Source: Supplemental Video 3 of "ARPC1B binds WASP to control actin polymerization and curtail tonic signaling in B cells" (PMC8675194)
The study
The authors study ARPC1B, a subunit of the actin-branching ARP2/3 complex that is highly expressed in immune cells, using cells from patients with ARPC1B deficiency and edited cell lines. They ask what it does in the actin cytoskeleton and in the low-level (tonic) signalling of resting B cells.

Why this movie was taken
To follow cytosolic calcium in single resting human Ramos B cells with and without ARPC1B. Left panel: WT. Right panel: ARPC1B-KO, made with CRISPR/Cas9. Cells were loaded for 5 min with Fluo-8 AM, a dye that brightens as cytosolic calcium rises, then washed and imaged live without added stimulus. Signal is shown in false colour, from dark purple (low) to yellow (high); the colour bar has no numbers. The printed clock runs from 00:00 to 05:00 (min:s). The methods give one image every 10 s, but the file has 61 frames, some of them repeats, so the exact frame interval is uncertain. The length of the white scale bar is not stated. The authors note that rare dead cells have a high calcium signal and were left out of their analysis.

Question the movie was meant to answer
How does the cytosolic calcium signal of individual resting cells behave over time, and does it differ between WT and ARPC1B-KO cells?

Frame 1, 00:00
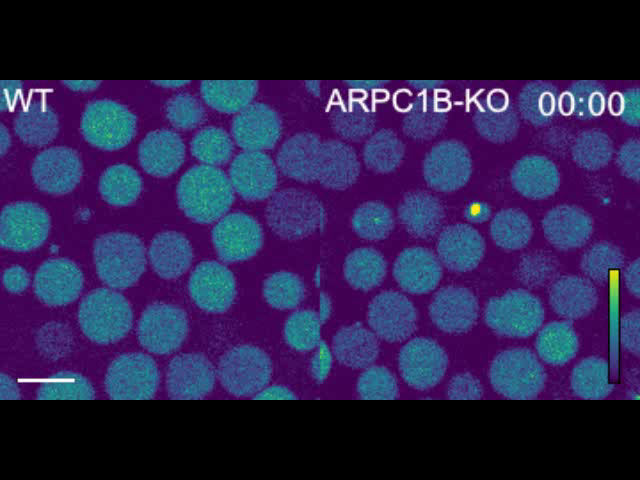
These are Ramos cells, a human Burkitt lymphoma line that carries IgM B cell receptors (BCRs). A resting B cell holds cytosolic calcium near 100 nM by pumping it out across the plasma membrane and into the ER. Even without antigen, BCRs signal weakly. When that signal activates PLCγ2, IP3 opens ER channels, and store depletion can then open Orai1 channels in the plasma membrane. From other B cell work, the cortical actin network limits BCR movement and so restrains this signalling; in mouse B cells, blocking ARP2/3 raised both BCR mobility and tonic signalling (PMC6591008). ARP2/3 builds the branched part of that network, so the experiment asks whether losing ARPC1B lets resting cells signal more, with the related subunit ARPC1A possibly compensating.

At the start, both populations sit mostly at rest: the round cells show low to intermediate, fairly even Fluo-8 signal, with no obvious calcium surge in an intact, fully visible cell. WT cells are brighter, with a median about 40% higher than KO on the display scale, but Fluo-8 is not ratiometric, so dye loading and focal height could explain this, and changes within each cell will say more. One small KO body holds a saturated spot; it is probably a dying cell or fragment. A fainter spot inside another KO cell may be dye trapped in an organelle.

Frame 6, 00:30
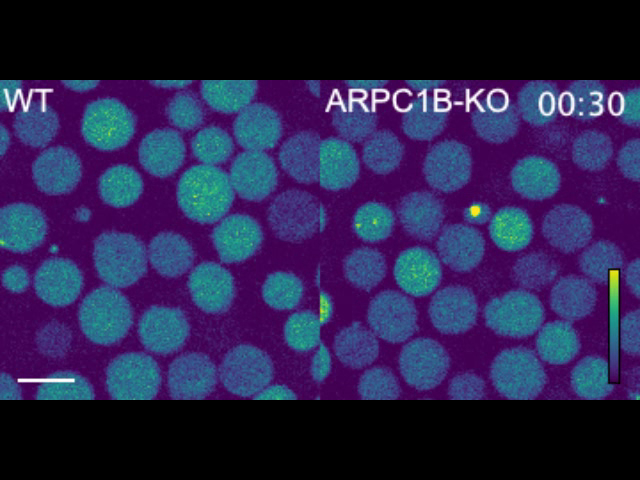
Individual ARPC1B-KO cells now fire brief calcium transients without added stimulus, while WT cells hold nearly steady. The KO cell with internal spots about doubles in brightness within 10 s, stays high at 00:20 and has lost roughly half of that rise by 00:30. Its close neighbour rises at 00:10, drops at 00:20 and rises again at 00:30, so its calcium repeats. A third, beside the saturated body, creeps up from 00:10 and then climbs steeply at 00:30. Other KO cells join in, including cells cut by the panel's left edge. Focus drift or bleaching would not make neighbours rise and fall out of step; this timing suggests each cell triggers its own release.

The speed fits IP3-gated ER release, with SERCA and plasma membrane pumps then clearing calcium, perhaps helped by Orai1 entry. Weaker cortical actin restraint on BCRs could supply the extra IP3, but the movie cannot show this. Sampling every 10 s may miss shorter peaks. Two WT cells brighten slightly, without a clear transient. The first cell's spots outlast its surge, supporting trapped dye.

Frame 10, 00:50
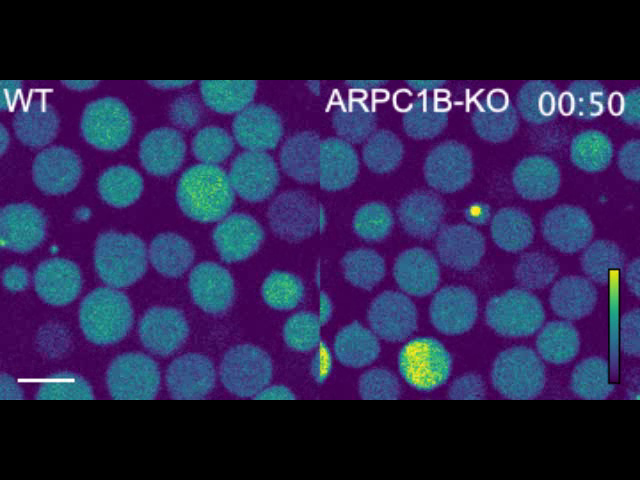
Calcium firing in the ARPC1B-KO population passes to new cells as earlier ones recover. The repeating cell and the one beside the saturated body are falling by 00:40 and near their neighbours' level by 00:50, so both can still clear calcium within 10 to 20 s. A previously quiet KO cell surges at 00:40 and climbs further by 00:50, the strongest response so far in a whole, intact cell. A cell cut off by the panel edge rises over the same interval, and another distant one brightens only at 00:50.

The large surge may mean more IP3, fuller stores or added Orai1 entry; Fluo-8 cannot distinguish these. One half of that cell is brighter, but the straight boundary could be a scan or compression effect, so I would not call it a local calcium source.

WT is quieter, not silent: one small WT cell steps up by about a third at 00:40 and stays up, the largest WT cell climbs gradually, and most others stay steady. The spots in the first KO cell fade, making trapped dye less certain, though they could have left focus.

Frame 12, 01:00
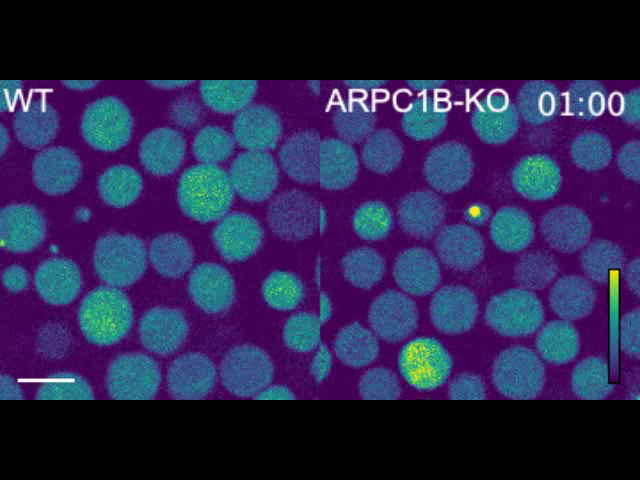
ARPC1B-KO cells keep firing as separate units, and how long calcium stays high varies from cell to cell. The edge-cut cell drops from near saturation to about resting level within 10 s, and the distant cell that rose at 00:50 is also back near rest. The strongest responder stays high, now for at least 20 s. Its release or Orai1 entry probably still balances pumping, whereas in the other two the trigger has probably ended and SERCA and plasma membrane pumps dominate.

Meanwhile a previously moderate KO cell brightens clearly and evenly, and two dimmer cells at the top edge rise by a similar amount from a lower start. The cell beside the saturated body also rises modestly, perhaps its second pulse, and the small spotted responder brightens again. Quiet cells lie between these responders, which argues against a wave spreading by contact.

The bright half of the strongest cell has become patchy, so it was not a fixed calcium source.

One more WT cell brightens by about a third within the step, while the largest bright WT cell stays elevated without a sharp spike. WT cells can therefore step up too, but fewer do so.

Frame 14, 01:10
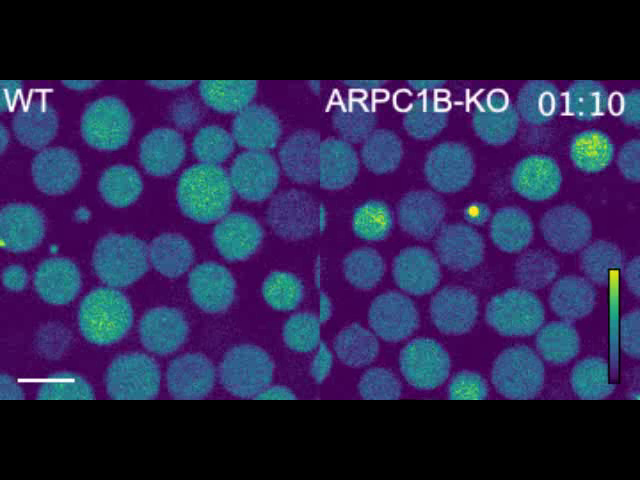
The strongest ARPC1B-KO responder now shuts its calcium signal off. After at least 20 s high, it falls within one 10 s step to only slightly above its quiet neighbours. The surge was therefore reversible, and the cell was neither dying nor leaky. SERCA and plasma membrane pumps evidently kept their capacity, so the plateau probably lasted only while ER release or Orai1 entry opposed them.

Firing again moves to other cells. The distant KO cell that pulsed at 00:50 and was back near rest at 01:00 surges almost to the top of the scale, so a cell can fire again, and harder, within 20 s. One cut by the bottom edge rises clearly. The cell that brightened at 01:00 stays elevated, while those at the top edge and the cell beside the saturated body ease back. The small spotted early responder climbs further, a repeat response. Its uneven interior could be ER or trapped dye.

WT cells barely change over the same step; the one that stepped up at 01:00 stays up, and the brightest shows no spike.

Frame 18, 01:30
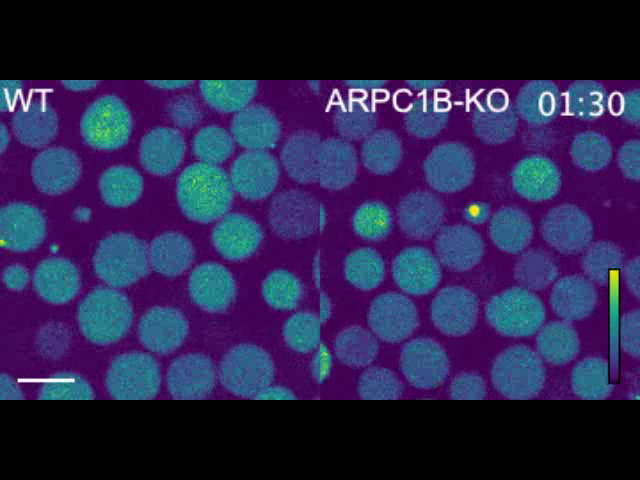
ARPC1B-KO cells keep switching calcium release on and off, each with its own time course. The cell that surged at 01:10 falls through an intermediate level at 01:20 to near rest at 01:30, whereas the bottom-edge cell loses most of its rise within one 10 s step. Slower decline could mean that some release or Orai1 entry continues while pumps work, or that this cell pumps more slowly. A quiet cell close to the small spotted responder jumps at 01:20 and is already easing at 01:30, when its neighbour and a cell cut by the panel's left edge brighten. The cell that rose at 01:00 remains elevated after 30 s, and the spotted cell declines only slowly, so brief pulses and plateaus coexist.

WT cells are not all static: the one that stepped up at 01:00 drops back by 01:20, completing a reversible pulse of about 20 s, the small one raised since 00:40 starts to decline, and another rises modestly at 01:30. High WT signal is thus not always mere baseline. WT swings are still smaller and fewer.

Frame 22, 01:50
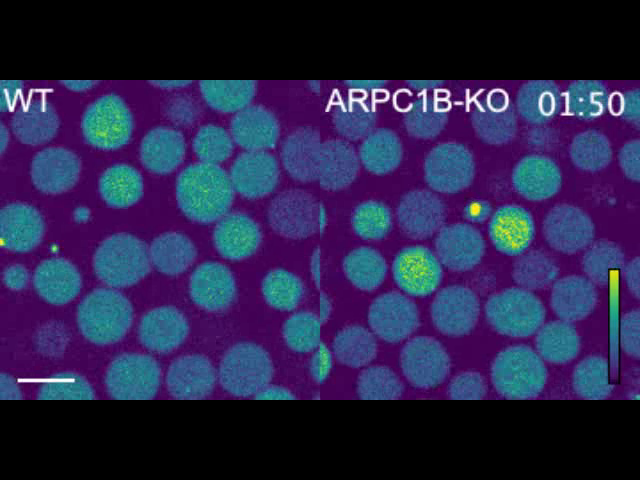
Two ARPC1B-KO cells fire strongly within the same 10 s step, and both have been active before. The cell beside the saturated body is near rest until 01:40, then climbs almost to the top of the scale at 01:50, well above its pulses near 00:30 and 01:00. Its stores therefore still hold releasable calcium, probably refilled by SERCA, and its pulses vary in size. The other cell, moderately raised at 01:30, dips at 01:40 and then surges. An almost unchanged cell lies between them, so their shared timing is probably chance.

Smaller events continue: one KO cell rises at 01:40 and is back near rest at 01:50, while two others brighten slightly at 01:50. The small spotted responder dips and then recovers partway.

A small WT cell also makes a clear pulse, brightening by about half at 01:40 and fully back at 01:50, as large and fast as some KO pulses. Another WT cell steps up at the same time and holds, while the large bright ones change little. WT cells can thus pulse too; so far the difference is mostly in how often cells fire, and in the largest peaks, not in the ability to fire.

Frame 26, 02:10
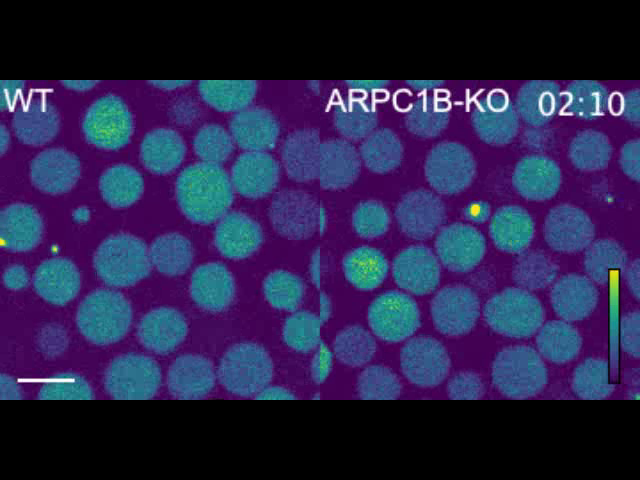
Calcium firing in the ARPC1B-KO population now clusters around one recovering cell. The two strong responders recover differently: the one beside the saturated body stays near the top of the scale at 02:00 and falls to an intermediate level only by 02:10, while the other has already dropped by 02:00 and is close to rest at 02:10. As this second cell recovers, three neighbours rise. One goes from near rest to a plateau within 10 s, one climbs over two steps, and the cell between the two responders rises modestly and stays up.

That last rise weakens my argument that an unchanged cell there made the shared timing chance. A released signal such as ATP could link neighbours, but this is a guess: another close neighbour stays quiet, a KO cell farther away also rises slightly, and independent firing could cluster by coincidence.

In WT, no cell surges. The cell that stepped up at 01:40 is back at rest by 02:00, another short reversible pulse, and one bright cell stays high. The contrast remains in how often large, abrupt transients occur rather than in average brightness.

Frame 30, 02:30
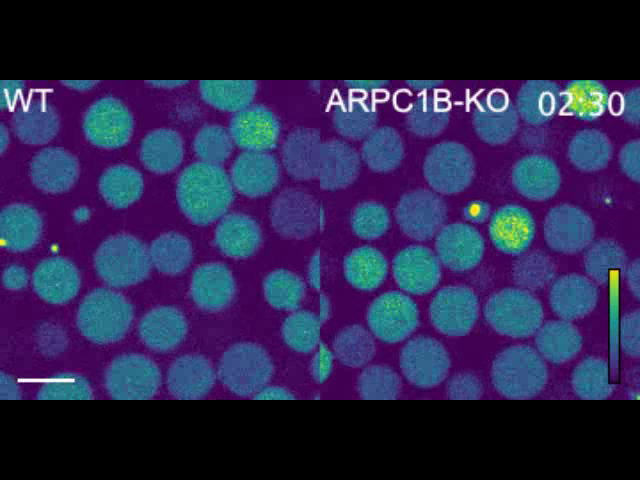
One ARPC1B-KO cell now fires again before its last surge has cleared. The cell beside the saturated body stops falling at the intermediate level of 02:10, climbs partway at 02:20 and nears the top of the scale at 02:30, about 40 s after its previous peak began. Its stores must still hold or have regained calcium, with Orai1 entry probably helping. Repeated peaks on a raised baseline suggest that IP3 production persists and its receptors cycle between opening and inhibition, although the dye cannot show IP3.

In the cluster, a cell near rest at 02:10 surges by 02:20 and has mostly recovered by 02:30, while its neighbour, the earlier second responder, rises to about the same level and declines much less. A distant top-edge KO cell then jumps from near rest almost to saturation, so strong firing does not require that cluster.

One WT cell also jumps abruptly at 02:30, by about two thirds, the largest WT rise so far. WT cells can fire large, sudden transients too, but so far much less often.

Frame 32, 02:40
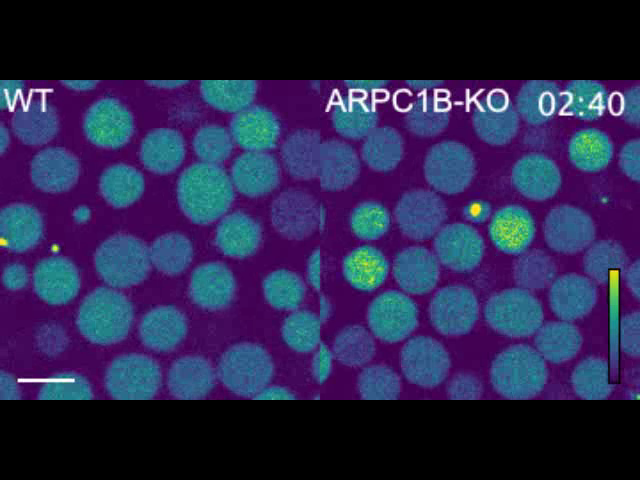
ARPC1B-KO cells start new calcium surges as others end, so firing again moves through the population. The top-edge cell drops from near saturation to a modest level within one 10 s step, so its release was brief and its pumps work quickly. Just below it, the distant cell that fired at 00:50 and 01:10 jumps high again after more than a minute near rest. This sequence could reflect a released signal such as ATP, but other nearby cells stay quiet, and this cell has fired before without its upper neighbour surging, so independent firing remains more plausible.

In the left-hand group, a cell already raised climbs almost to the top of the scale and the small cell above it rises clearly, while their close neighbour falls back toward rest. Such opposite changes in near-contacting cells fit cell-by-cell control of IP3-gated release and clearance. The cell beside the saturated body stays high, so its renewed surge lasts at least 10 s; ongoing release or Orai1 entry is probably offsetting the pumps.

The WT cell that jumped at 02:30 remains raised, easing only slightly, and no other WT cell surges.

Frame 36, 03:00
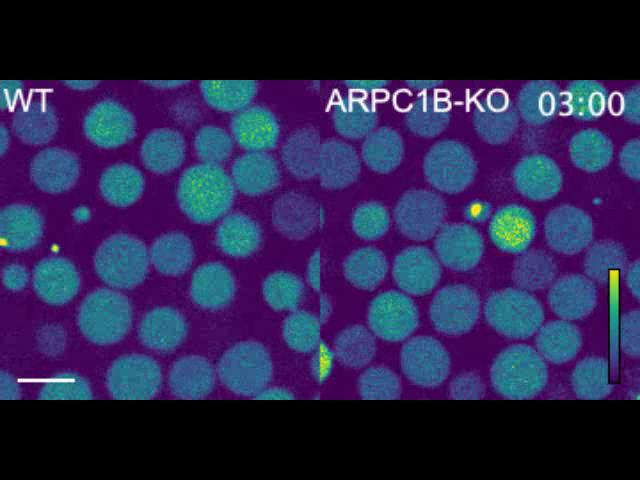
Calcium clearance now dominates in several ARPC1B-KO cells, but one stays locked in a high state. In the left-hand group, the near-saturated cell falls almost to rest within one 10 s step, and the small cell above it drops to a modest level. The cell below the top-edge responder stays high at 02:50 and recovers mostly by 03:00. The cell beside the saturated body barely declines, so its second peak has become a plateau of about 30 s. Since nearby cells clear calcium quickly, sustained IP3-driven release with Orai1 entry is a likely explanation, though slower pumping in this cell is possible.

New firing continues: a cell cut by the left edge surges at 03:00, and the top-edge cell appears to rise again from 02:50, partly behind the clock.

In WT, the cell that jumped at 02:30 remains raised, and the largest bright cell rises modestly by 02:50. WT elevations can therefore also last, but no new abrupt surge appears.

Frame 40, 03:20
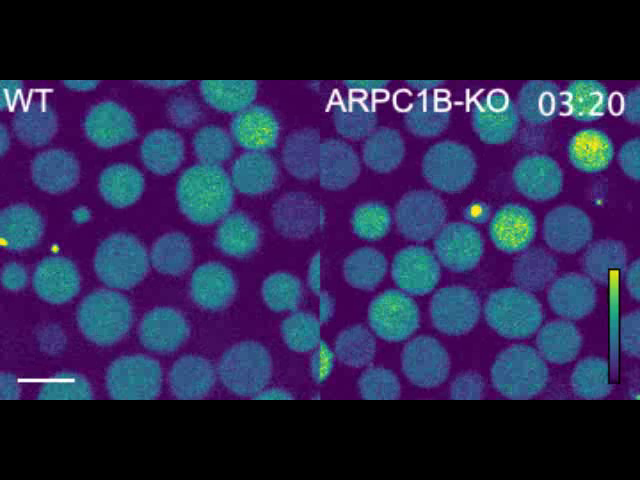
One ARPC1B-KO cell now fires another large surge about 40 s after its last, with a slow start before the steep rise. The cell just below the top-edge responder, mostly recovered at 03:00, rises slightly at 03:10 and nears the top of the scale at 03:20. In other cells, calcium released by one IP3 receptor helps open its neighbours, so release can become self-amplifying (PMC6127726), and a small early rise can tip a cell into a surge. That probably applies here, and implies that the ER kept or regained releasable calcium.

The top-edge cell behind the clock brightens in the same step. A quiet KO cell near the top edge rises more gradually to a moderate level, while three cells in the left-hand group brighten modestly. The left-edge cell falls steadily. The cell beside the saturated body dips only slightly, so its plateau now spans about 50 s, strengthening the case for sustained release with Orai1 entry.

In WT, the largest bright cell declines and a bright neighbour edges higher, but no cell surges abruptly.

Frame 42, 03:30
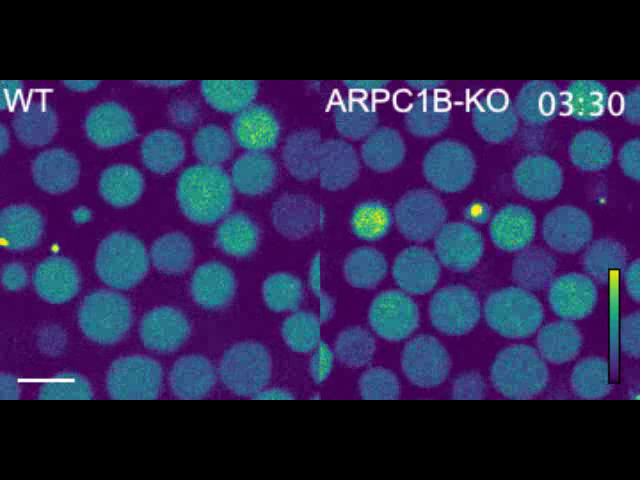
The ARPC1B-KO cell just below the top-edge responder ends its latest surge abruptly, dropping from near the top of the scale to about its neighbours' level within one 10 s step. Its 02:40 surge stayed high for longer, so this release was briefer, perhaps because its ER was only partly refilled or its IP3 receptors closed sooner. The cell beside the saturated body also falls to an intermediate level. Its long plateau is giving way, so calcium release or entry has probably weakened relative to pumping.

The small cell in the left-hand group, only modestly raised at 03:20, now climbs almost to saturation. This is a second example of a modest rise before a steep one, consistent with self-amplifying release. A close neighbour that brightened alongside it at 03:20 instead falls back, so a small rise need not become a surge. A quiet KO cell farther away rises moderately, while the top-edge cell recovers.

WT cells barely change, and the brightest stays elevated.

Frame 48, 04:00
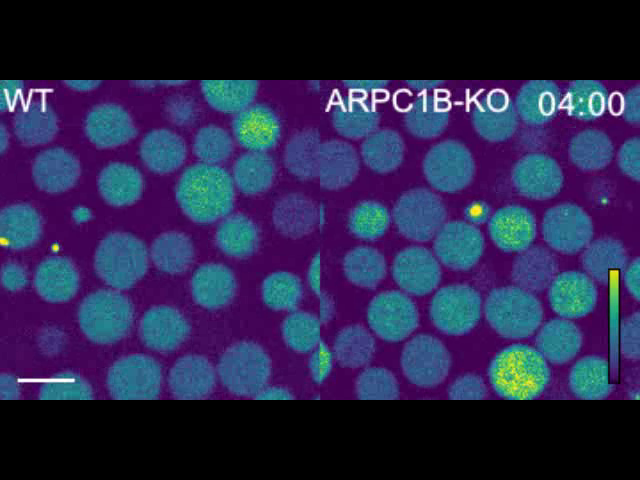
ARPC1B-KO cells now show three release patterns at once: a sudden surge, repeated pulsing and a slow decline. The large cell near the bottom edge stays near rest until 03:50, then nears the top of the scale by 04:00. No modest rise precedes it at this sampling, so a slow start is either not required or shorter than 10 s. The cell beside the colour bar, partly raised at 03:30, peaks at 03:40, falls by 03:50 and rises again modestly at 04:00. Release can therefore restart within about 20 s, probably as IP3 receptors recover from inhibition while IP3 persists.

The cell beside the saturated body rises again at 03:50 and stays up, so its earlier fall was a pause in prolonged signalling. The small left-hand cell instead declines slowly over 30 s, suggesting that residual release or Orai1 entry opposes its pumps. A top-edge cell pulses briefly at 03:50.

In WT, the brightest cell edges higher, but none surges.

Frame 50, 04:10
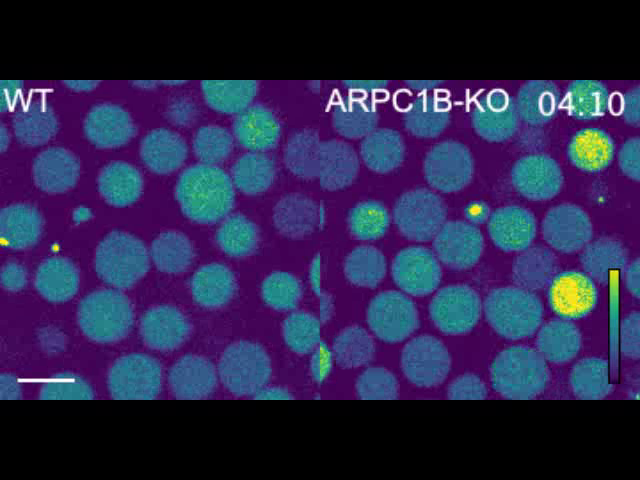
Two ARPC1B-KO cells fire repeat surges within the same 10 s step. The cell just below the top-edge responder jumps from near rest almost to saturation. This is its fourth large surge, after 01:10, 02:40 and 03:20. The last gaps, 40 and 50 s, would fit a slow cycle of release, store refilling and IP3 receptor recovery, but the earlier gap was about 90 s, so it keeps no fixed period. The cell beside the colour bar turns its modest 04:00 rise into near saturation, again consistent with self-amplifying release.

The top-edge cell behind the clock also brightens. Its activity near its lower neighbour's surges could reflect a shared signal, but both fire often enough for coincidence.

The large bottom-edge KO cell clears its surge within one step, so its pumps are fast. The cell beside the saturated body eases to an intermediate level, and one left-hand cell rises modestly.

In WT, the cell that jumped at 02:30 falls back part of the way, still well above its earlier rest, and none surges.

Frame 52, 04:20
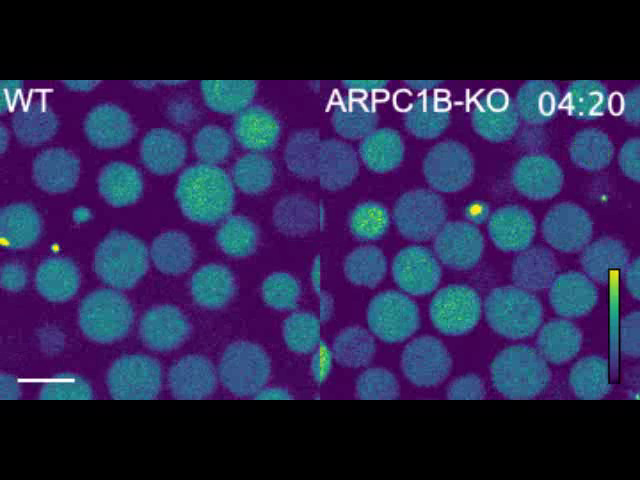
Two strongly firing ARPC1B-KO cells shut off their calcium surges within the same 10 s step, while weaker activity starts elsewhere. The cell just below the top-edge responder drops from near saturation to rest. Its surges vary in length without a steady trend: those at 03:20 and 04:10 were high at only one time point, the one at 02:40 lasted about 10 s longer, and the one at 01:10 faded over two steps. How long its IP3 receptors stay open, or how much its stores hold, therefore probably differs from surge to surge. The cell beside the colour bar falls just as steeply but settles slightly above its dimmest neighbours, perhaps with some release or Orai1 entry continuing.

The top-edge cell behind the clock also recovers, so it rose and fell with its lower neighbour. The distant colour-bar cell kept the same timing, however, so this does not show local coupling.

The small left-hand cell climbs again before fully returning to rest, and two other KO cells brighten modestly. The cell beside the saturated body stays partly raised.

WT cells barely change, and none surges.

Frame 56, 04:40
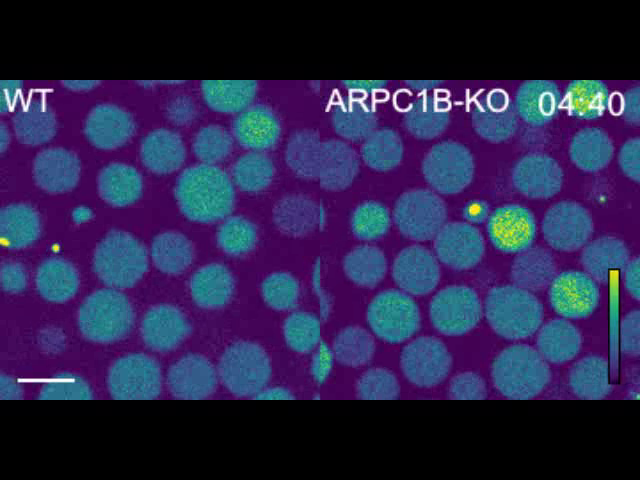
Two ARPC1B-KO cells build toward large repeat surges through the same two-step rise. The cell beside the saturated body and the one beside the colour bar each brighten modestly at 04:30, then climb steeply by 04:40, most strongly in the first. This adds support for small IP3-gated releases sensitising further receptors until release amplifies itself. The colour-bar cell fires again only about 30 s after its last peak, so its ER probably still held or quickly regained calcium.

The cell just below the top-edge responder makes a smaller pulse at 04:30, about 20 s after its 04:10 surge, and is nearly recovered by 04:40. This adds to its irregular spacing; partly refilled stores could explain the smaller pulse. The top-edge cell behind the clock rises with it again but stays high, so any shared trigger does not set duration.

Several other KO cells return toward rest. In WT, the largest bright cell eases slightly and none surges.

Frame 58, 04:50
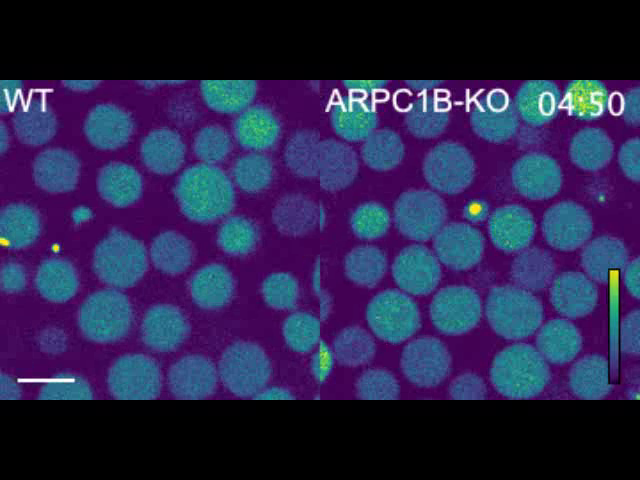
The two ARPC1B-KO cells that surged together at 04:40 now clear calcium to different levels. The cell beside the colour bar falls to about its neighbours' level within one 10 s step. The one beside the saturated body drops from near the top of the scale only to an intermediate level, the raised baseline it held earlier. Its pumps can clearly remove calcium fast, which makes generally slow pumping a poor explanation for its long plateaus. Persistent IP3-driven release, probably with Orai1 entry, fits better.

A KO cell under the panel label jumps to about twice its resting brightness in the same step, far from both recovering cells. Several others brighten modestly, including one in the left-hand group and the large bottom-edge cell; these could be early rises or small pulses that stop there. The top-edge cell behind the clock stays high, now for at least 20 s, so this cell too can hold a plateau.

WT cells barely change, and none surges.

